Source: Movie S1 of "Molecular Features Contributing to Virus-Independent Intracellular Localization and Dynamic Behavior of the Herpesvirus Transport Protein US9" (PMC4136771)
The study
US9 is a small tail-anchored membrane protein of herpes simplex virus, known to be involved in anterograde transport of the virus in neurons. The authors put GFP-tagged US9 into cultured cells and primary rat neurons and examine where it is and how it behaves, with and without infection or mutation.

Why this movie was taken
It is the live-imaging part of the study. Human breast cancer cells (MDA-MB-231) were transiently transfected with a plasmid for full-length US9 fused to GFP (called g9) and filmed alive about 16 h later, with no virus present. Green is GFP-US9; the paper refers to green spots as US9-containing vesicles. Single panel, showing only a portion of one transfected cell, an elongated protrusion. Fluorescence microscope (not described as confocal), 100x objective. The file has many repeated frames (642 frames, about 209 distinct). Frame interval and scale are not given for the file, and no clock or scale bar is visible in the first and last frames. Which end of the protrusion faces the cell body is not stated.

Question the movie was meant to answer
How does GFP-US9 behave over time in a living cell without other viral proteins?

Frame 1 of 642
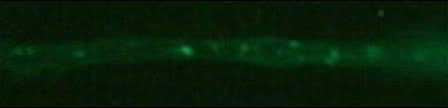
The transfected cell has already sorted GFP-US9 onto membranes inside a long protrusion: roughly ten clear puncta of differing brightness, probably vesicles or small clusters, are strung along it over a fainter continuous glow. US9 is tail-anchored, held in the bilayer by a hydrophobic segment near its C-terminus with most of the protein facing the cytosol, so its puncta should report membrane carriers rather than soluble cargo. In other work, the related pseudorabies virus US9 appears at the plasma membrane and on intracellular vesicles (PMC3602541). US9 has been reported to bind kinesins, but whether that drives transport in axons is disputed (PMC9866217). Such carriers normally travel along microtubules with pauses and reversals; neither tracks nor motors are labelled here.

With no virus present, the movie tests whether US9-bearing membranes move using only host machinery. The brightest punctum sits mid-protrusion and is slightly elongated, which could mean a tubular carrier, two neighbours or movement during exposure. The diffuse signal probably combines surface membrane, unresolved small carriers and out-of-focus light. One end is broader and hazier. The authors' labelled companion movie of this same protrusion calls movement away from that end anterograde, so it probably faces the cell body. A single frame cannot separate moving vesicles from docked ones.

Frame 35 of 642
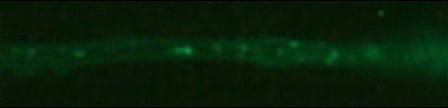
The brightest US9-bearing membrane is stretching along the protrusion's long axis, while most of its neighbours stay where they were. Its end facing the broad, hazy region stays nearly fixed, and signal extends gradually from the other side until the compact punctum has become a short bar with its brightest part still at the fixed end. That weakens my earlier suggestion of motion during exposure, since a whole carrier in transit should shift at both ends. Probably a motor is drawing a tubule out of a tethered endosome or Golgi-derived carrier, or a second, dimmer vesicle is separating from it or arriving beside it; these cannot yet be told apart at this resolution.

At the protrusion's far end, the outer of two puncta moves in until it touches its parked neighbour, lingers there, then separates and heads back outward by the end of the interval. Contact followed by release and reversal suits a carrier handled by opposing motors, or one that docks briefly without fusing. The stationary majority suggests docked or paused carriers, with no long-range run evident so far.

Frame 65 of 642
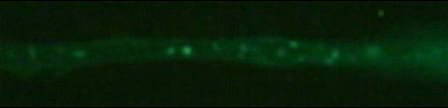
The bright US9-bearing membrane has now resolved into two: a dimmer punctum moves gradually away from the broad, hazy end, while the brighter partner stays put and becomes rounder. The bar first narrows in the middle, then a dark gap opens and widens, though faint signal still lies between them. This makes a vesicle arriving from elsewhere, one option in my last note, unlikely, because the dim one emerges from the bright one's position.

The likeliest readings are fission of a pulled-out tubule, with GFP-US9 shared unequally between the two products, or separation of two vesicles that had been too close to resolve. A thin membrane bridge could also remain undetected. Motion along the protrusion's axis suits a motor on a microtubule, but so slight a displacement is not proof. Either way, no other viral protein is needed for this.

At the far end, the carrier that had touched its neighbour keeps moving outward for the first part of the interval, then slows and settles, dimmer than before. The other carriers mostly hold position, as if tethered or paused.

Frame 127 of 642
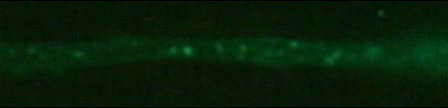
A second US9-bearing carrier sets off away from the hazy end, this one from a punctum in the wider stretch of the protrusion. The punctum first brightens, then smears into an oblique streak on the side away from the hazy end, and finally resolves into two dim spots: one stays at the origin while the other has begun to move off. So the signal is not lost but divided, as expected if a motor draws a carrier from an anchored membrane, or if one of two overlapping vesicles leaves.

The dimmer partner of the brightest membrane reverses: it drifts a little farther out, lingers, then heads back toward the hazy end, leaving the gap slightly narrower than at the start, while the bright punctum hardly moves. Opposing kinesin and dynein on one carrier could produce this, and in other work such a pair is enough for runs, pauses and reversals of purified vesicles (PMC10662051). Elastic recoil through an unresolved membrane tether would look similar. The reversal makes the membrane bridge I mentioned more plausible and clean fission less certain, though a free vesicle could also turn back. Most other carriers stay in place.

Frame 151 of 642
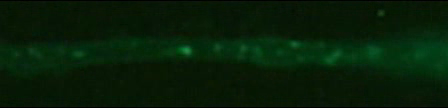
The dimmer US9-bearing membrane completes its return and rejoins its bright partner: it elongates as it closes the gap, and the two end as one bright spot with a dim shoulder facing away from the broad, hazy end. The bright partner again stays nearly fixed. This closing of the full gap fits retraction of a tubule that never fully detached, or a dynein- or kinesin-driven return followed by docking or fusion. Overlap of two separate vesicles below the resolution limit would look the same, so the split I described earlier need not have been fission.

In the wider stretch, the carrier that has just left its parked origin keeps travelling the opposite way, away from the hazy end. It brightens and elongates as it nears a stationary punctum, with a gap still between them, while its origin holds still. Meanwhile a faint punctum within the hazy region edges farther toward that end. Opposite movements within one protrusion argue against bulk flow or whole-protrusion drift and suggest local forces on individual carriers, probably motors of either polarity. Most other carriers remain parked.

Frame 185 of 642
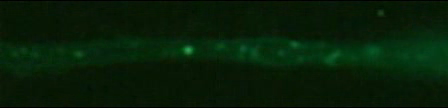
The bright US9-bearing membrane finishes taking in its dim partner: the shoulder facing away from the hazy end shortens and disappears early in the interval, leaving one compact, round punctum that stays single. Its brighter core fits GFP-US9 being gathered into a smaller area, as expected if a tubule retracted fully or if two carriers fused and rounded up. Tight docking or overlap below the resolution limit remains possible, and a brighter core alone does not prove that the membranes mixed.

Late in the interval, this punctum and the faint carrier beside it both edge toward the hazy end by a small amount, while more distant carriers hold still. A shared nudge suggests local shifting of cytoplasm or of a common track more than two independent motor runs, though the step is barely above the noise.

The travelling carrier in the wider stretch slows almost to a halt just short of the stationary punctum, a pause rather than an end to its outward course. At the far end, a parked punctum divides late on, and its brighter part moves outward while a dimmer spot stays. Two carriers have now left parked sites in the same direction, so motion here is not limited to remodelling in place.

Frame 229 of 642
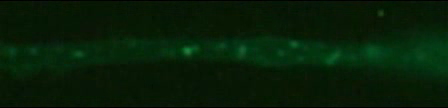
The US9-bearing carrier travelling through the wider stretch resumes its course and reaches the stationary punctum ahead of it. The gap between the two neighbours closes step by step, and the parked one brightens and elongates across the protrusion as they merge or overlap. Its gain in signal means the traveller came alongside rather than leaving focus; fusion, docking and simple passing cannot yet be separated.

At the far end, the carrier that had split off moves steadily outward and joins a faint punctum near the border of the view, which brightens. Both runs lead away from the hazy end.

The brightest membrane becomes lopsided again, this time toward the hazy end, opposite to its first extension. Its compact punctum grows a small shoulder that strengthens over the second half of the interval into a dimmer lobe, while the core stays in place and loses some brightness. The faint carrier on that side keeps its distance, so it did not supply the lobe. A new tubule drawn out by a motor would fit, as would two docked vesicles shifting apart; the latter means my previous note's compact state need not have been full fusion or retraction. Most other carriers stay parked.

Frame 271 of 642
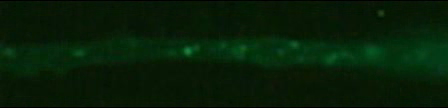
The travelling US9-bearing carrier emerges on the far side of the stationary punctum it had met, so it passes that membrane rather than ending its run there. The transversely elongated signal loosens, and by the end of the interval a separate dim spot lies on the side away from the hazy end, while the parked punctum stays put and loses the brightness it had gained. Passing on a neighbouring track fits best; brief docking, or exchange of one vesicle for another, is not excluded.

Closer to the hazy end, the oblique carrier in the wider stretch begins to remodel: late in the interval its bar lengthens and bends into a shallow arch toward that end, while its other end stays nearly in place. That resembles a flexible tubule being drawn out, though a dim vesicle lining up beside it would look similar.

At the far end, one of two faint puncta edges outward and dims, a weak signal appears briefly partway to its neighbour, and the neighbour then brightens a little. A short run ending in docking or fusion is the simplest reading, though a focus change could contribute. The brightest core keeps its place and its lobe, so that extension has stalled. Most other carriers remain parked.

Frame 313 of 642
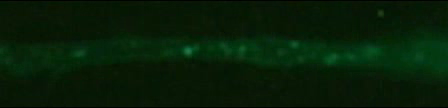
The last US9-bearing carrier at the protrusion's far end travels outward, away from the hazy end, until it leaves the field. It barely moves at first, then shifts steadily to the border before vanishing, so this is movement rather than fading in place. Its nearest neighbour stays parked, which argues against drift of the whole protrusion. A slow start followed by a one-way run suits motor engagement on a microtubule, using only host machinery. Its final distance cannot be known.

The carrier that passed the stationary punctum also moves on in the same direction. It crosses most of the space to the next faint carrier and ends almost touching it, while the punctum it left keeps its place. This one-way course, with parked membranes on either side, favours directed transport over confined jiggling.

Nearer the hazy end, the arched carrier no longer reads as one continuous curve: a compact, bright spot remains at the anchored end, with a separate dimmer spot toward the hazy end. Either a tubule was severed or thinned below detection, or my arch was always two neighbouring vesicles. The brightest core keeps its place and a faint lobe, so anchored and mobile carriers coexist here.

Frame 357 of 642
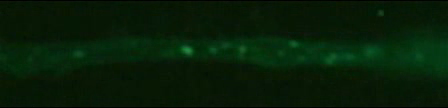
The travelling US9-bearing carrier overtakes a second parked one on its way toward the brightest core. It merges with the faint carrier on that side into one blurred spot, stretches obliquely, and then separates on the far side as a distinct leading spot, still well short of the core. The dim signal left behind is the parked carrier. Having met and passed two stationary membranes in one direction, this carrier is most simply explained by a motor on a track running past them, though an exchange of one vesicle for another during overlap cannot be excluded.

At the far end, a faint carrier appears near the border soon after the earlier one left, and advances toward the hazy end along the opposite side of the protrusion. Whether it is the same carrier returning is unknown, but it shows that both directions are in use.

Meanwhile, the brightest core reabsorbs its stalled lobe and is nearly round by mid-interval, before lengthening again along a different oblique axis. This fits a pliable tubule retracting and the membrane then being pulled anew, or docked vesicles shifting around one another. The core barely moves, so it behaves as anchored throughout. Most other carriers remain parked.

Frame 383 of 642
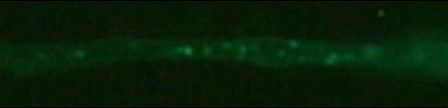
The travelling US9-bearing carrier keeps going toward the brightest core and closes about a quarter of the remaining gap. The parked carrier it passed stays near its place, edging slightly toward the hazy end and becoming more distinct, so the space between them widens with no visible bridge. That favours a separate carrier, though a thin tubule could still join them. Continued one-way progress suits a motor more than confined drift.

At the far end, the faint incoming carrier also advances, in the opposite direction, closing roughly a quarter of its distance to the next parked punctum. Two carriers moving toward each other's ends within the same interval cannot both be carried by one flow of cytoplasm.

The core's oblique stretch becomes a tapering tail away from the hazy end, the direction of its first extension. The tail forms early and then lengthens while becoming fainter along its length, and the core stays in nearly the same place and dims. Signal spreading from an anchored membrane into a tubule fits; a second vesicle sliding off the core could look alike. Most other carriers remain parked.

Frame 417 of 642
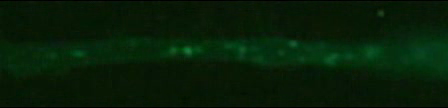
The anchored, brightest US9-bearing membrane again sends signal away from the hazy end, and this time the tail resolves into a distinct punctum. The tail persists and lengthens over the first third of the interval. It then pinches between its tip and the core, and the tip brightens as a separate spot while the core stays in place. This repeats the first split, at the same site and in the same direction, as expected if a local track or motor repeatedly draws out a tubule. Faint signal still bridges the gap, so fission is unproven, and two docked vesicles parting would look similar.

The travelling carrier from the wider stretch keeps advancing and becomes a dim shoulder beside the core, having docked or merely come too close to resolve. Its run has now carried it past two parked membranes and across a substantial part of the visible protrusion, which makes it transport rather than local remodelling. At the far end, the incoming carrier continues toward the hazy end and brightens, closing on its parked neighbour. These opposite courses, the fixed core and the parked carriers argue against bulk flow.

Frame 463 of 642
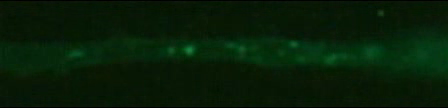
A faint US9-bearing carrier near the protrusion's far end travels toward the hazy end and joins its parked neighbour. It barely shifts at first, advances, pauses, then moves again and closes the gap. The neighbour holds still throughout, ending as one obliquely elongated spot with a tail on the side the carrier came from. Run, pause and arrest suit motor-driven transport ending in docking or fusion, though overlap below the resolution limit would look alike. An earlier carrier left the field here in the opposite direction, so host machinery can move US9 membranes both ways along this stretch. Whether this is the same carrier returning is unknown.

At the brightest core, the hazy-end shoulder disappears and the core rounds up, as if the docked carrier had been absorbed or now overlapped it fully. The punctum on its other side stays separate and the gap is slightly clearer, which favours fission but does not exclude a thin tether. Most other carriers remain parked.

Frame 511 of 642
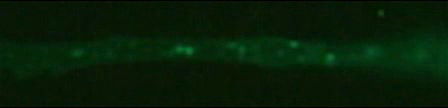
The brightest US9-bearing membrane and its separated partner come back together, the second such cycle at this site. Both hold their spacing at first. The core then stretches obliquely toward its partner while the partner dims and edges inward, and by mid-interval a continuous, tapering bridge spans the gap. The bridge shortens quickly into a lobe against the core, brighter than the partner had been, and the pair then stays as two touching spots. A tubule that never fully detached and is now recoiling would fit. So would two carriers meeting: the partner returning while the traveller that docked on the hazy-end side comes out on this side. The second reading explains the extra brightness, and the authors' labelled companion movie follows the traveller through the core in this way.

At the far end, the joined carrier loses the brightness it had gained, and faint puncta then appear on the hazy-end side of the parked one, the clearer of them moving toward that end. This suggests that the incoming carrier passed its neighbour rather than fusing with it, though its identity through the overlap is inferred.

Nearer the hazy end, the arched carrier draws in its trailing signal and becomes one compact, brighter spot, consistent with tubule retraction or clustering. The other clear puncta remain parked.

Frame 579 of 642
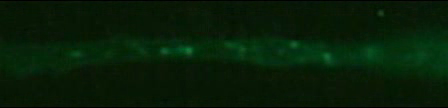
The anchored, brightest US9-bearing membrane parts from a partner a third time, again on the side away from the hazy end. The two first blur into one tapering bar. The partner then separates as a faint patch and moves on, becoming more compact, until their spacing has more than doubled. The core stays fixed and is brightest while the gap is dark. Late on it dims and stretches after the partner, and weak signal fills the gap again.

Repeated excursions along one line could mean a tubule pulled repeatedly from an anchor. This time the authors' companion movie marks the departing spot as the traveller from the wider stretch continuing outward, and the brighter core would then hold the earlier partner's membrane. Overlap at the core hides which is true. The late tail may be a separate, new extension.

Beyond the far-end parked punctum, two faint carriers move the other way, toward the hazy end. The leading one runs steadily, passing beneath another faint, stationary spot; the second advances a little, then pauses. In the wider stretch, the recently compacted carrier lengthens obliquely again, so its tubule retraction or clustering was reversible. Most other carriers remain parked, which argues against bulk flow.

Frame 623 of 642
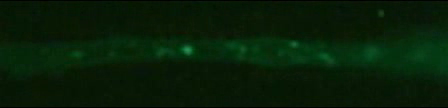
The brightest US9-bearing membrane takes back the stretch it had sent toward its partner, but this time the partner does not come with it. The core's tail persists through the first half of the interval, then shortens quickly into the fixed core, which ends round and brighter. That supports my earlier idea that the core had dimmed because GFP-US9 was spread along a tubule. Meanwhile the partner keeps its distance, edges farther out, and dims into a loose, uneven patch. Retention of the partner makes separate membranes more likely than in earlier cycles, although an undetected tether could remain.

The faint carrier coming from the far end reaches this partner around mid-interval and can no longer be told apart from it. Two carriers with opposite headings now overlap, which may be why the patch looks loose and uneven. The second faint carrier behind it stays paused for most of the interval.

In the wider stretch, the oblique carrier lengthens into a short bar because its brighter end moves away from the hazy end while the other end stays in place. That is probably a tubule pulled from an anchored membrane, or one of two neighbours starting to leave. Most other carriers remain parked.

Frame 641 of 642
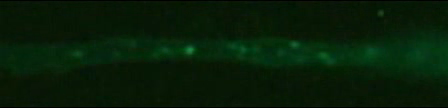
The overlapping US9-bearing membranes beside the brightest core now part in opposite directions, while the core remains round and sends out no new tail. The loose patch separates gradually into two faint pieces: one moves a little toward the core, and a dimmer one drifts farther from the hazy end. Because a carrier from the far end had just run into this patch, the simplest reading is that it and the outward-moving partner are passing each other. Breakup of one membrane into two would look similar. The core edges a little toward the hazy end, so the gap persists with no visible bridge. Behind them, the second faint carrier ends its pause and moves toward the hazy end again.

In the wider stretch, the oblique bar becomes less continuous late on. Its brightest part is the leading end, still moving away from the hazy end, with dimmer signal left behind, as in a thinning tubule or parting neighbours.

Most other carriers remain parked. Across the movie, most US9 membranes pause, but a few make sustained runs in both directions, passing parked neighbours, and others remodel in place, all without other viral proteins. The motors and tracks responsible remain inferred.

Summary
GFP-US9, a tail-anchored protein, marks membranes in the protrusion: about ten clear puncta over a fainter glow that probably combines surface membrane, unresolved carriers and blur. Most puncta stay parked throughout, but a few carriers travel. One leaves a punctum in the wider stretch, passes two parked puncta and reaches the brightest core, moving away from the hazy end with pauses (about frames 80–430, roughly a fifth of the visible length). Another exits at the far end by 313. In the opposite direction, a faint carrier enters at the far end, reaches a parked punctum (about 319–463) and appears to pass it; two faint carriers then move on toward the hazy end, the leading one meeting an outbound carrier beside the core (about 605–641). The core is nearly fixed but remodels: a partner leaves and rejoins (1–185), a second separates by 417 and returns by 511, and a third leaves by 579 and stays out. Such runs suit kinesin and dynein on microtubules, but neither was labelled. This file carries no clock or scale, so speeds are not given.

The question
Without other viral proteins, GFP-US9 sits on discrete membranes that mostly pause, sometimes travel in either direction along the protrusion, and sometimes separate and rejoin. The clearest evidence is the long outward run (80–430) and the inward run (319–463), both among parked neighbours, which argues against bulk flow or drift. The authors' companion movie labels the first direction anterograde, so the hazy end probably faces the cell body. The movie cannot show whether US9 itself recruits motors or merely rides on host carriers, because it has no control cargo or mutant. It lacks the resolution to prove fission, fusion or identity through overlaps. It shows one protrusion of one overexpressing cell.

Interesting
First, moving carriers meet parked ones, which brighten, and emerge on the other side. I am fairly confident of the movements, less so that the same carrier emerges each time. Photoconverting single carriers, with labelled microtubules and nocodazole, would test passing against docking and exchange.

Second, partners leave the core three times on the same side. The first two may be tubules pulled from an anchored endosome. The authors' labelling follows the third as the long-distance traveller continuing past the core, which would make the core a stop on a track. Confidence is moderate. Super-resolution imaging or photobleaching one partner would test continuity.

Third, the core dims while stretched and brightens when its tail returns (579–623), as if GFP-US9 moved between core and tubule. Confidence is moderate to low, since focus changes could mimic this. Rab or TGN markers, kinesin-1 or dynein inhibition, US9 mutants and an unrelated tail-anchored GFP would show what the carriers are and whether US9 matters.

